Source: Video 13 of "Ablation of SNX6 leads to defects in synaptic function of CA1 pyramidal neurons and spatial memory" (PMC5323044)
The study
The authors compare normal neurons with neurons lacking SNX6, a protein that links cargo to the dynein–dynactin motor, and ask how the postsynaptic scaffold protein Homer1b/c is distributed in dendrites and spines.

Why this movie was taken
It is one of the live recordings of Homer1c in dendritic segments. It shows a cultured mouse hippocampal neuron of normal genotype (Snx6+/+), co-transfected with EGFP (green, shows the shape of the dendrite) and mCherry-Homer1c (red), imaged by TIRF microscopy. Three stacked panels show the same field: merge (top), EGFP (middle), mCherry-Homer1c (bottom). White lines, drawn by the authors, outline the dendritic shaft and spines. White arrowheads, also added by them, mark positions along the path of a Homer1c-labelled structure they followed. Images were taken at 2 frames/s and play at 10 frames/s; the printed clock runs from 0 to 92 s. Scale bar 1 µm according to the video caption (the related still figure gives 2 µm).

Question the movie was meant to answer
What do Homer1c-labelled structures do over time, and where are they relative to the shaft and spines?

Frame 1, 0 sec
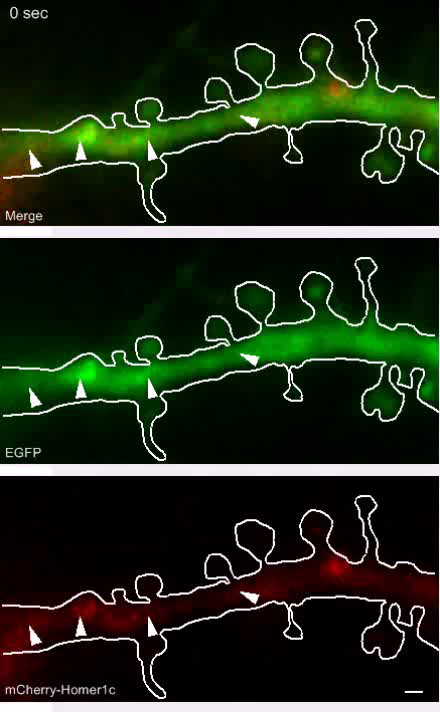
This stretch of hippocampal dendrite is a shaft bearing spines, the small protrusions that usually receive excitatory synapses. Homer1c is a scaffold of the postsynaptic density: in other work, its EVH1 domain binds Shank and group I metabotropic glutamate receptors, its coiled coil drives tetramerization, and it helps tie receptors to internal calcium stores. A spine's supply must come through the shaft, by diffusion of soluble protein or by motor transport along microtubules, which in dendrites run in both directions, so dynein can carry cargo either way. SNX6 links cargo to dynein–dynactin; this neuron has it, so the movie shows the normal behaviour against which the knockout can be judged.

At the start, much of the visible Homer1c lies in the shaft. Its brightest cluster sits beside the base of a bulbous spine, with weaker patches in the shaft near a swelling further along, where EGFP is also bright, so local volume or closeness to the coverslip may contribute there. The spine heads hold little detectable Homer1c, at most a faint trace in that bulbous spine, but TIRF under-reports heads lifted off the glass. The arrowheads mark positions within the shaft, so the followed structure probably travels there. One frame cannot tell whether any cluster is mobile, anchored or membrane-associated.

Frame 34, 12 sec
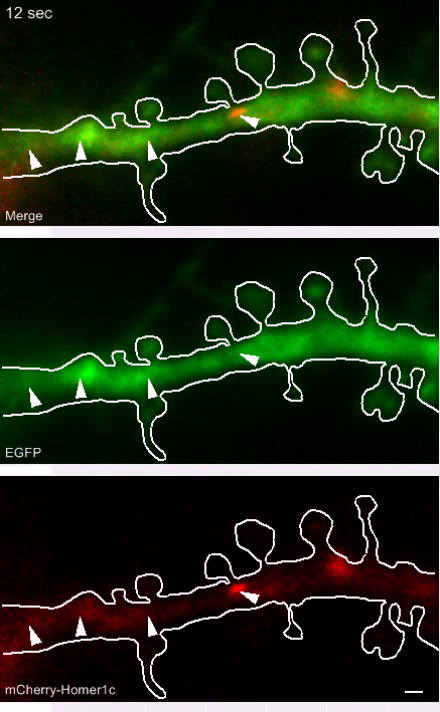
The neuron is carrying a compact Homer1c-rich structure along the dendritic shaft, probably on microtubules by a motor. It is faint near the first arrowhead by 1 s and distinct just past it at 2 s, reaches the swelling at 3 s, is level with the next pair of spines at 6 s, and arrives at the base of a small spine further along by 12 s. That is about 11 µm in 10 s if the bar is 1 µm, double if it is 2 µm. A directed run like this without visible reversals is hard to explain by diffusion. It moves at about 1.5 µm/s until 8 s, then slows to roughly a third of that, perhaps through obstacles, motor competition or a track change. It dims around 7-8 s, perhaps by moving away from the glass.

EGFP shows no matching travelling spot, so this is concentrated Homer1c, perhaps on a vesicle or tubule. It has not entered a spine. The cluster near the bulbous spine stays put, suggesting an anchored pool. Neither the motor nor the direction relative to the soma can be identified here.

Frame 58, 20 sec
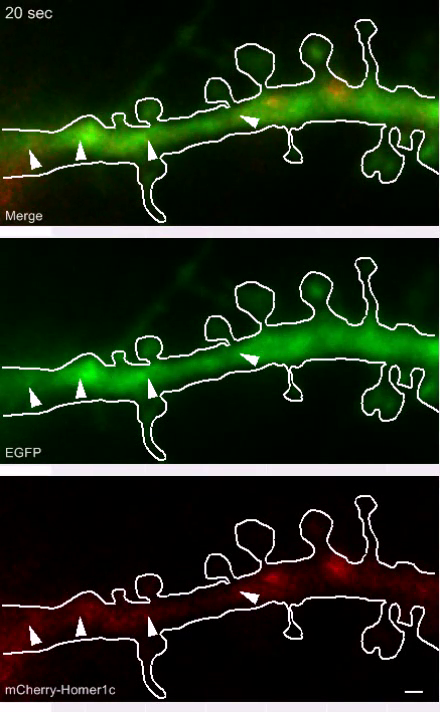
The Homer1c structure has left its fast run and halts in the dendritic shaft beside the large spine. After a slip back of 0.2-0.3 µm at 13 s (1 µm bar), it steps about 1 µm to the shaft below the large spine's neck by 14 s. It then holds there within about 0.2 µm until 19 s, and by 20 s has stepped nearly 1 µm further, just past the neck. Net advance is about 2 µm in 8 s, several times slower than the run. Such a stop would fit a motor detaching, opposing motors competing, or tethering. In other work, dendritic lysosomes and kinesin-driven peroxisomes stall at actin patches, which are often found at spine bases (PMC6669925); the movie cannot tell whether that happens here.

The structure is dimmer than at 12-13 s but stays visible, so its identity is fairly secure. The dimming probably reflects a move away from the glass, because the nearby anchored cluster stays bright and so bleaching is unlikely; loss of Homer1c is possible. It stops beside two spine bases without visibly entering either, so nearness alone is not delivery.

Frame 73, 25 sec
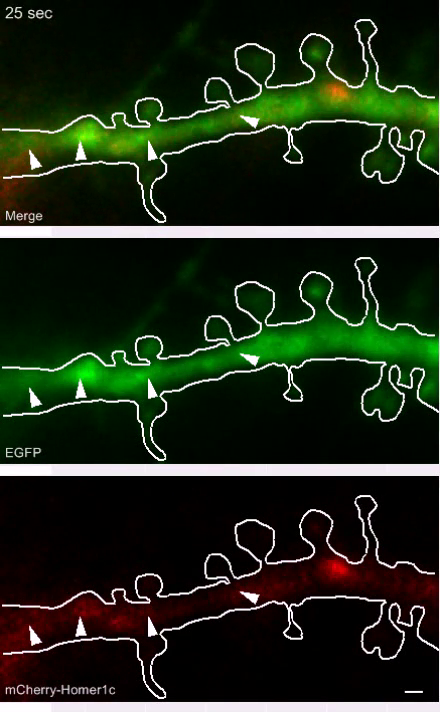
The Homer1c structure does not stay beside the large spine: the dendrite carries it onward along the shaft to the anchored cluster beside the bulbous spine. It dims and broadens as it moves forward at 21-24 s, covering most of the 3-4 µm to the cluster (1 µm bar). At 25 s it is no longer separate, and the cluster has become brighter and wider, while EGFP there stays flat. The simplest reading is that the travelling structure has joined or stopped at the cluster; passing above or below it would look the same in TIRF.

A second, fainter Homer1c spot runs the opposite way in the same seconds: beside the small spine's base at 21 s, in the narrow shaft at 22-23 s, and past the earlier pair of spines by 25 s, about 7 µm in 4 s. Because both are visible at once, this is not the first structure turning back. It may have split from it near the large spine at about 20 s, or crossed its path. Two cargoes moving opposite ways in one segment fit the mixed microtubule polarity known in dendrites, or different motors. No Homer1c visibly enters a spine head.

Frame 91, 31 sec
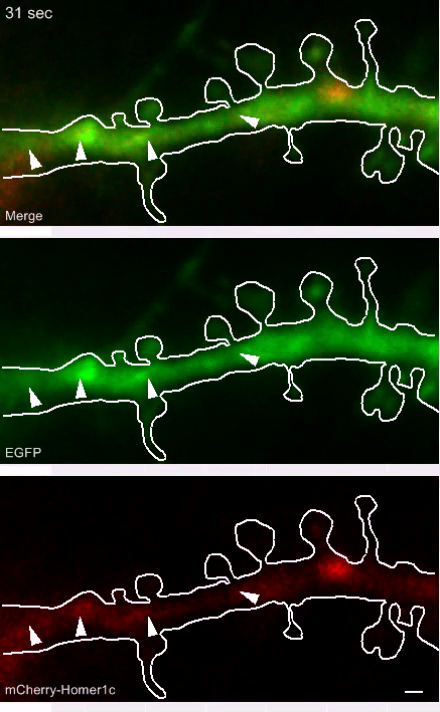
The dendrite now holds its first Homer1c structure at the cluster beside the bulbous spine. From 25 through 31 s the cluster stays roughly half again as bright as before and wider along the shaft, with no EGFP change, so neither extra volume nor a shift of the whole shaft toward the glass explains it. The added Homer1c signal is about what the travelling structure carried at its brightest, which supports docking over random fluctuation. Tethering to the cluster, or to whatever anchors it, would explain a stop of several seconds. The head of that spine gains nothing detectable.

The second, fainter structure slows and pauses at the dendritic swelling. It moves back about 1 µm from 25 to 26 s (1 µm bar), sharpens at 27 s and barely moves by 28 s, without matching EGFP brightening. By 29 s it has faded, leaving only the weak Homer1c usually seen at the swelling. It may have left the evanescent field, moved on undetected or dispersed; no clear spot shows its exit.

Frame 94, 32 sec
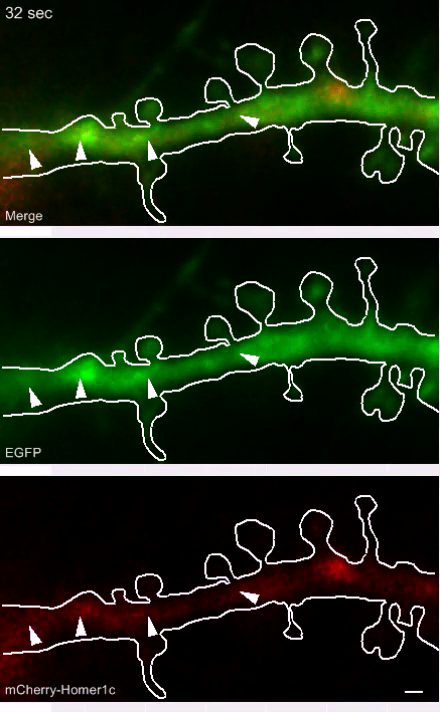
The extra Homer1c held at the cluster beside the bulbous spine is probably starting to leave. Within this second the cluster loses most of the brightness it gained at 25 s, and its signal extends about 1 µm (1 µm bar) along the shaft on the side facing the large spine. EGFP there does not fall, so the shaft has not simply lifted off the glass. A docked cargo pulled back along the shaft would stretch the signal this way; loosening of the cluster, or a shift of the cargo deeper into the shaft, would also fit, because no separate spot can be resolved yet.

The core of the cluster keeps its place. The faint Homer1c in that spine's head does not grow, so the stop of about seven seconds left no detectable deposit there. The swelling, where the second structure was last seen, holds only weak, diffuse Homer1c.

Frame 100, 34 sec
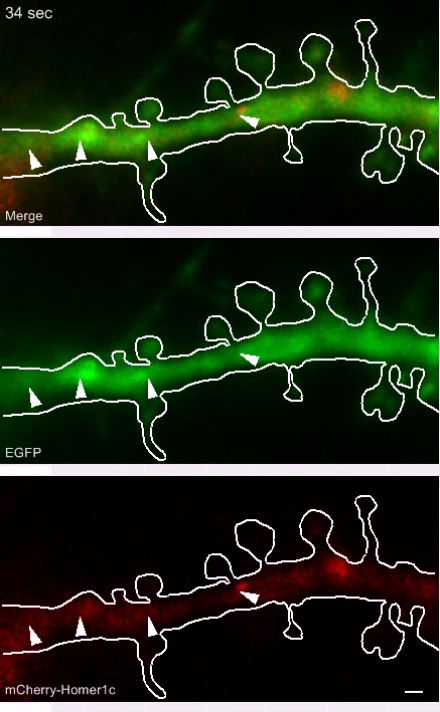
A Homer1c structure leaves the cluster beside the bulbous spine and moves back along the dendritic shaft toward the large spine. A broad patch lies about 1 µm from the cluster's centre at 33 s and about 2 µm away at 34 s (1 µm bar), while the cluster itself returns to the brightness and width it had before 25 s. The dendrite therefore seems to have held a mobile structure at a stationary pool for several seconds and released it in the opposite direction. In reconstituted systems, dynein and kinesin on one vesicle are enough to give runs, pauses and reversals (PMC10662051).

At the same time a separate compact spot appears beside the small spine's base, faint at 33 s and distinct at 34 s, with little displacement. It is visible together with the leaving patch, so it is another structure. It could be the one that faded at the swelling after 28 s, returning at about 2 µm/s unseen, or one moving toward the glass. EGFP shows no matching spot for either, and no spine head gains Homer1c.

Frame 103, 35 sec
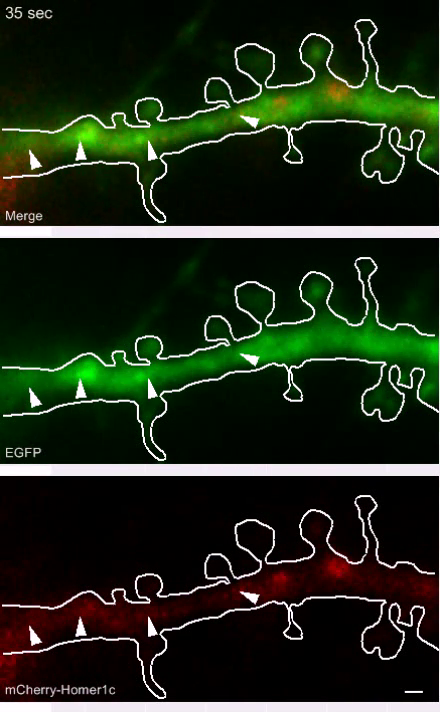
The Homer1c structure released from the cluster continues back along the dendritic shaft and sharpens as it goes. By 35 s it is a compact spot between the bulbous and large spines, about 1 µm closer to the large spine than at 34 s (1 µm bar). Its gain in sharpness probably means that it has come nearer the glass.

The other spot, beside the small spine's base at 34 s, is gone at 35 s. It may have left the evanescent field or moved away. It is unlikely to be the spot now seen past the large spine's neck, because the patch approaching from the cluster already accounts for that one. EGFP has no matching new spot, so local volume does not explain it. No Homer1c visibly enters the large spine, and the cluster beside the bulbous spine stays in place at its earlier brightness.

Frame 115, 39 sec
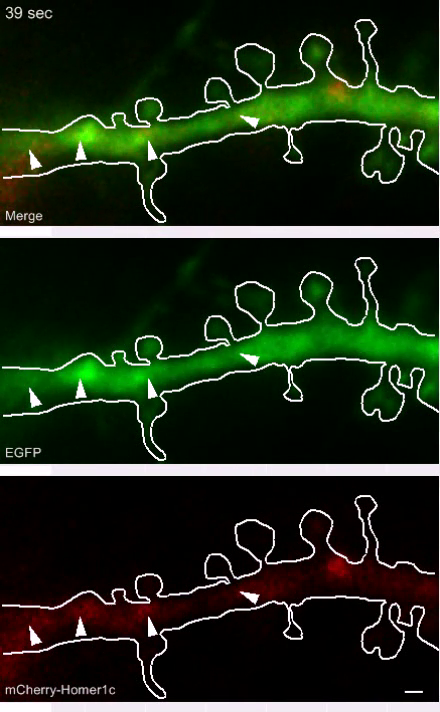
The returning Homer1c structure makes a second fast directed run, now back along the dendritic shaft. From between the bulbous and large spines at 35 s it passes the large and small spine bases at 36 s, enters the narrow shaft at 37 s, and reaches the earlier spine pair by 39 s. That is about 8 µm in 4 s, or 2 µm/s (1 µm bar), slightly faster than the outward run. It passes the small and large spines without the halt it made there at 14-19 s, so those sites do not stop every cargo.

Continuous detection in every second makes this a secure reversal of direction, as expected from opposing motors or a switch between oppositely oriented microtubules. At 36 s it is unusually bright and elongated. Motion during the exposure, a tubular shape, or overlap with the spot seen nearby at 34 s could explain that.

EGFP shows no matching spot. No Homer1c visibly enters a spine, so these passages leave no detectable deposit. The cluster beside the bulbous spine stays anchored.

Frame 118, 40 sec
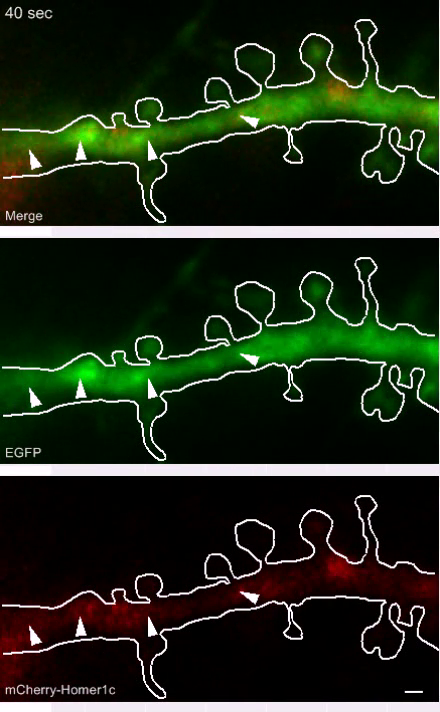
The returning Homer1c structure takes a shorter step, about 1.5 µm (1 µm bar), from the earlier spine pair to the base of the stubby spine. At 39 s it was beside the pair; at 40 s that place is back to its usual weak signal, and Homer1c at the stubby spine's base has about doubled. The step is shorter than those of the preceding seconds, so the run is slowing or has just ended. The signal at 40 s is broad, with two close peaks, which could be an elongated carrier, cargo beginning to spread, or two structures together.

EGFP does not brighten at that site, so local volume does not explain the gain. Neither of the paired spines visibly gains Homer1c. A slight rise over the stubby spine's head cannot be told from blur of the bright spot just below it. The cluster beside the bulbous spine stays anchored.

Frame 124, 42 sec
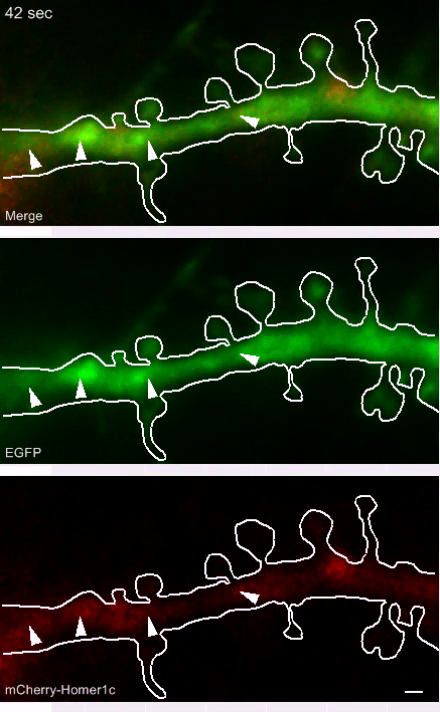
The Homer1c structure has stopped in the dendritic shaft at the base of the stubby spine. From 40 to 42 s it stays within about 0.1 µm (1 µm bar), at roughly twice the Homer1c level seen there before it arrived. After a run at 2 µm/s, so complete a stop suggests capture by a tether, or detachment from the track, more than slow progress against an obstacle. Actin at the spine base would be a candidate, as in other work on dendritic lysosomes (PMC6669925), but nothing here labels it.

It looks dim because the surrounding shaft also carries diffuse Homer1c, and it weakens a little by 42 s without leaving. EGFP stays about level, arguing against a volume change. The spot lies at the mouth of the stubby spine but does not visibly move into its head, and the cluster beside the bulbous spine remains anchored.

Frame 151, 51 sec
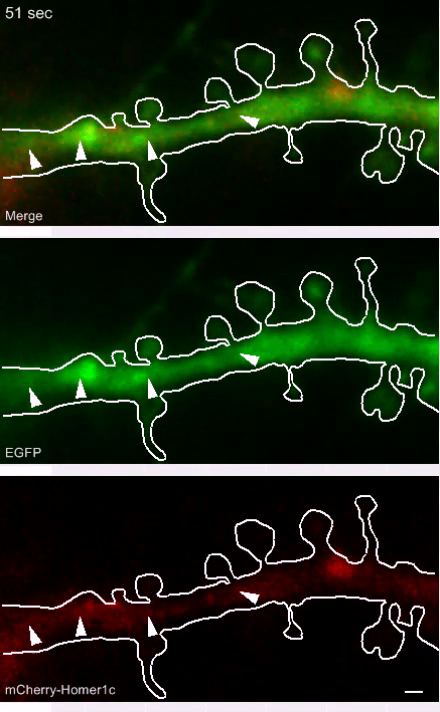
The dendrite keeps one Homer1c structure parked at the base of the stubby spine while a second, weaker one moves in the shaft. The parked structure has now held its place for about 11 s, shifting by no more than 0.2 µm (1 µm bar). It dims by about a fifth towards 51 s, perhaps by sinking slightly from the glass. This is far longer than the six-second halt beside the large spine, so the holding here is strong.

The second structure appears past the large spine's neck at 47 s, passes the neck at 48 s, is beside the small spine's base at 49 s, and goes into the narrow shaft at 50-51 s, about 4 µm in 4 s. It is seen together with the parked structure, so it is not the same cargo. It runs toward the swelling, as the earlier returns did, but slows and fades at 51 s.

EGFP shows no matching spot for either. No spine head gains Homer1c beyond blur over the stubby spine, and the cluster beside the bulbous spine remains anchored.

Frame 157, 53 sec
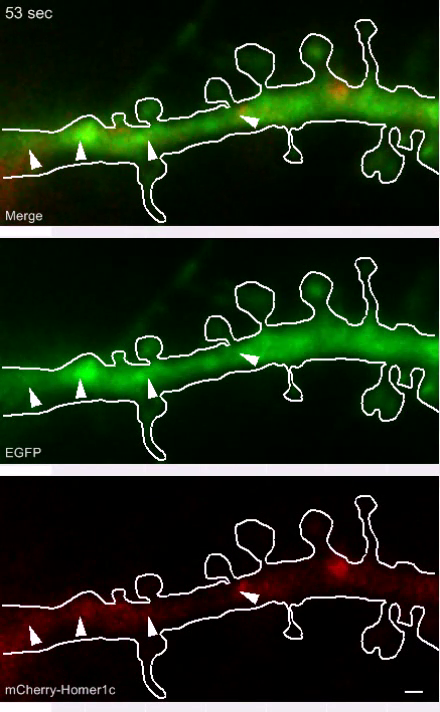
A compact Homer1c structure is again visible in the dendritic shaft beside the small spine's base, so the weak cargo's retreat was probably not sustained. Its spot in the narrow shaft at 51 s has almost faded by 52 s, with no progress toward the swelling, and a distinct spot appears at the spine base at 53 s. If they are the same cargo, it reversed and advanced about 2 µm in 1-2 s (1 µm bar), within the speeds seen earlier and consistent with motors switching direction. But no intermediate position is resolved, so another structure moving closer to the glass fits equally well.

Homer1c was also seen at this base at 12-13 and 33-34 s, which hints at local tethering or a track feature there, although the fast return at 36 s passed it without stopping. The other structure remains parked at the stubby spine's base, weaker at 52 s and clear again at 53 s. EGFP shows no matching spot for either, and no spine head gains Homer1c. The cluster beside the bulbous spine stays anchored.

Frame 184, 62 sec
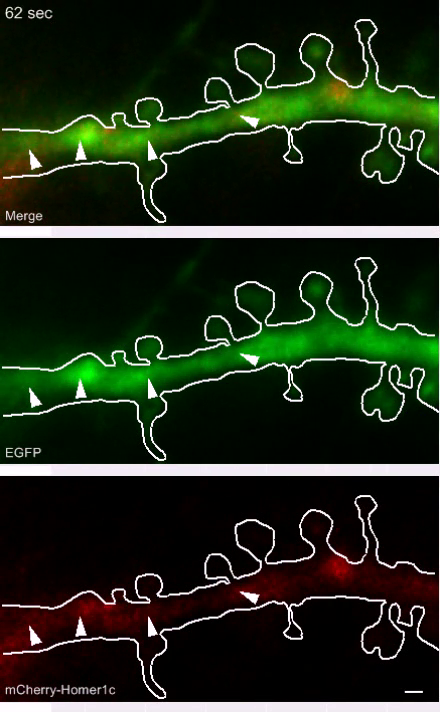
The Homer1c structure stays parked at the base of the stubby spine until 61 s, and at 62 s it starts to move. It has then been held for about 21 s within roughly 0.2 µm (1 µm bar), through all the other traffic, at about twice the surrounding Homer1c level. At 62 s its spot lies about 0.5 µm closer to the swelling, and the former site is dimming. So the tether can let go, and the cargo seems able to resume in the direction of its last run.

The weaker spot beside the small spine's base is gone by 54 s and does not return. At 59 s a bright spot shows for a single second in the shaft beyond the tall thin spine, too briefly to tell whether it moved.

EGFP near the stubby spine changes by less than a tenth, so volume does not explain the parked signal. The stubby spine's head shows no Homer1c separable from blur of the spot below it, so long parking at its base is not visible delivery. The cluster beside the bulbous spine remains anchored.

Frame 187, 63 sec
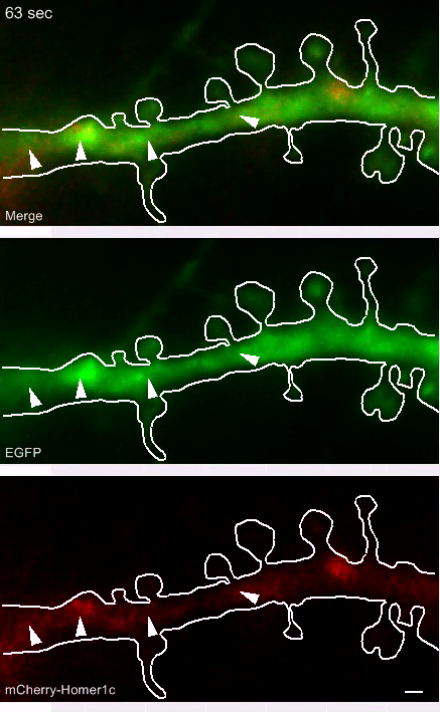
The Homer1c structure released from the stubby spine's base moves back along the dendritic shaft into the swelling. In this second it travels between 1 and 2 µm (1 µm bar), and its old site falls to the Homer1c level seen before it arrived at 40 s. With the short step at 62 s, this makes a directed departure in the same sense as the 35-39 s run, so a motor has probably re-engaged after the tether let go.

At the swelling the signal is bright and has two peaks, one on the near side and one on the far side. An elongated carrier, motion during the exposure, or overlap with Homer1c already at the swelling could each cause that. EGFP at the swelling rises by only a few per cent, too little to explain the gain. The stubby spine keeps no detectable extra Homer1c once the structure has gone, so its stay left no visible deposit. The cluster beside the bulbous spine stays anchored.

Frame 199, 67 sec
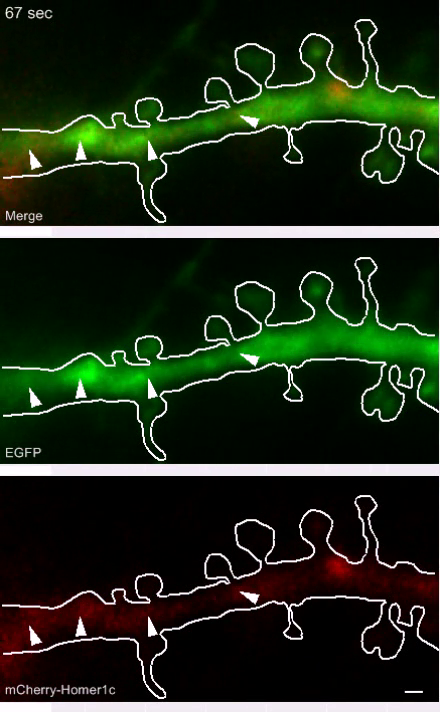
The Homer1c structure crosses the dendritic swelling and leaves on its far side. At 64 s its spot is already on the side away from the stubby spine, and at 65 and 66 s it lies progressively further back, about 0.6 µm in 2 s (1 µm bar), weakening as it goes. By 67 s it can no longer be followed; a faint signal about 2 µm further on, near the first arrowhead, could be the same cargo but is close to the noise. It is therefore heading back to the stretch from which the first structure came at 1-2 s.

The fading is gradual and accompanies movement, so cargo slipping deeper into the shaft or speeding up is more likely than dispersal in place. Bleaching is unlikely, because the cluster beside the bulbous spine stays bright and anchored. The swelling keeps its own weak Homer1c and its prominent EGFP, so it has not moved off the glass. No nearby spine gains Homer1c.

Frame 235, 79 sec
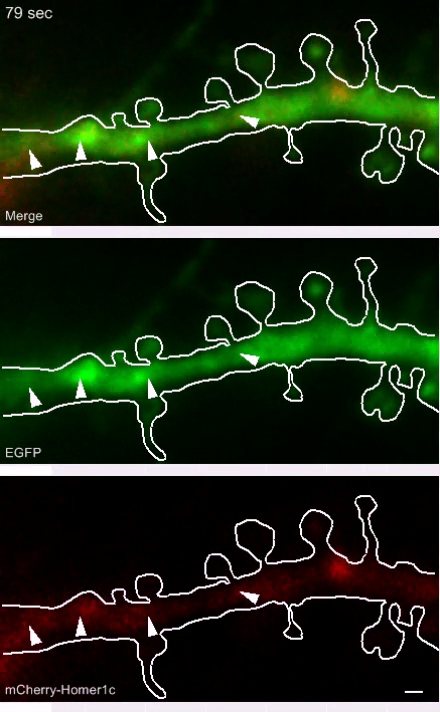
The dendrite carries no detectable directed Homer1c transport over these 12 s. From 67 to 79 s, Homer1c stays weak and diffuse around the swelling, and no compact spot re-forms there, in the narrow shaft or beside the small and large spines. Earlier runs lasted about 4-9 s, so a comparable bright run should have been noticed, though a brief visit or one deeper than the evanescent field could be missed. Carriage along this stretch therefore seems episodic, with quiet spells between runs, and the last cargo may have dispersed or left.

EGFP brightens modestly in the shaft at the base of the earlier spine pair from about 73 s, without a matching Homer1c gain. The shaft there probably moved slightly toward the glass or gained local volume, which shows that such shifts need not create a Homer1c spot.

The cluster beside the bulbous spine loosens briefly around 73 s and is compact again by 79 s, still anchored. The faint Homer1c in that spine's head shows no lasting gain, so even a persistent neighbouring pool produces no visible transfer into it.

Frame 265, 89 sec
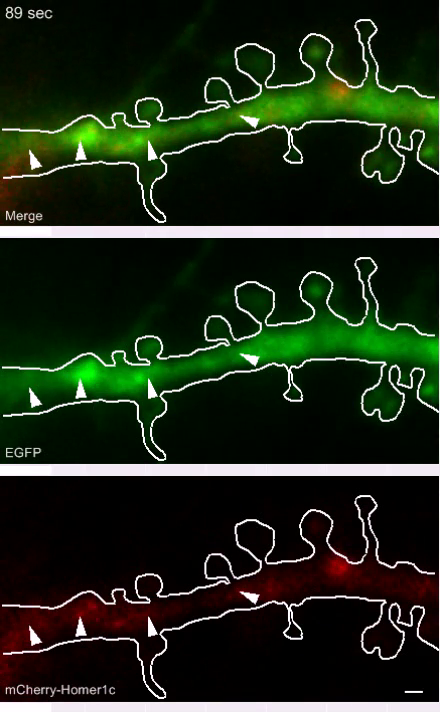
The dendrite stays quiet, with no directed Homer1c run between 79 and 89 s, which extends the lull to more than 20 s. Weak Homer1c around the swelling and toward the earlier spine pair flickers from moment to moment. A slightly stronger patch beside the swelling at 89 s is within that range, so it does not show that cargo has returned.

The cluster beside the bulbous spine has now held its place for almost the whole recording, and its brightness is close to what it was before and after the mobile structure stopped there at 25-32 s. The dendrite therefore seems to hold at least two Homer1c populations, one mobile and one stationary, and the visit left no clear lasting gain in the stationary one. The stationary pool could be tethered cargo waiting near the spine, or a postsynaptic density on the shaft itself; without a presynaptic marker the movie cannot tell. EGFP is clearly visible in that spine's head, so at least part of it lies within the evanescent field, yet its faint Homer1c does not build up, so delivery remains undetected.

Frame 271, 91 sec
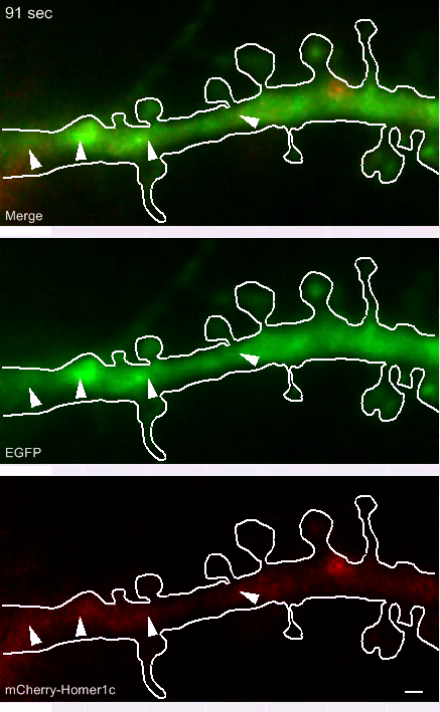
The dendrite shows no directed Homer1c transport between 89 and 91 s, so the quiet spell lasts almost to the end of the recording. The slightly stronger Homer1c beside the swelling at 89 s fades to diffuse signal by 91 s without a spot leaving it. That supports reading it as flicker of weak local Homer1c, not returning cargo. EGFP there stays bright, so the swelling has not lifted off the glass.

The cluster beside the bulbous spine varies slightly and is compact at 91 s, still in place. That spine's head keeps its EGFP but gains no Homer1c.

Over the movie as a whole, the main mobile Homer1c structure appears to run out to the stationary cluster, stop there, and return the way it came, with long halts at spine bases, while weaker structures move independently. No delivery into a spine was seen, though slow or soluble entry could escape detection. SNX6's contribution cannot be judged from this normal neuron alone.

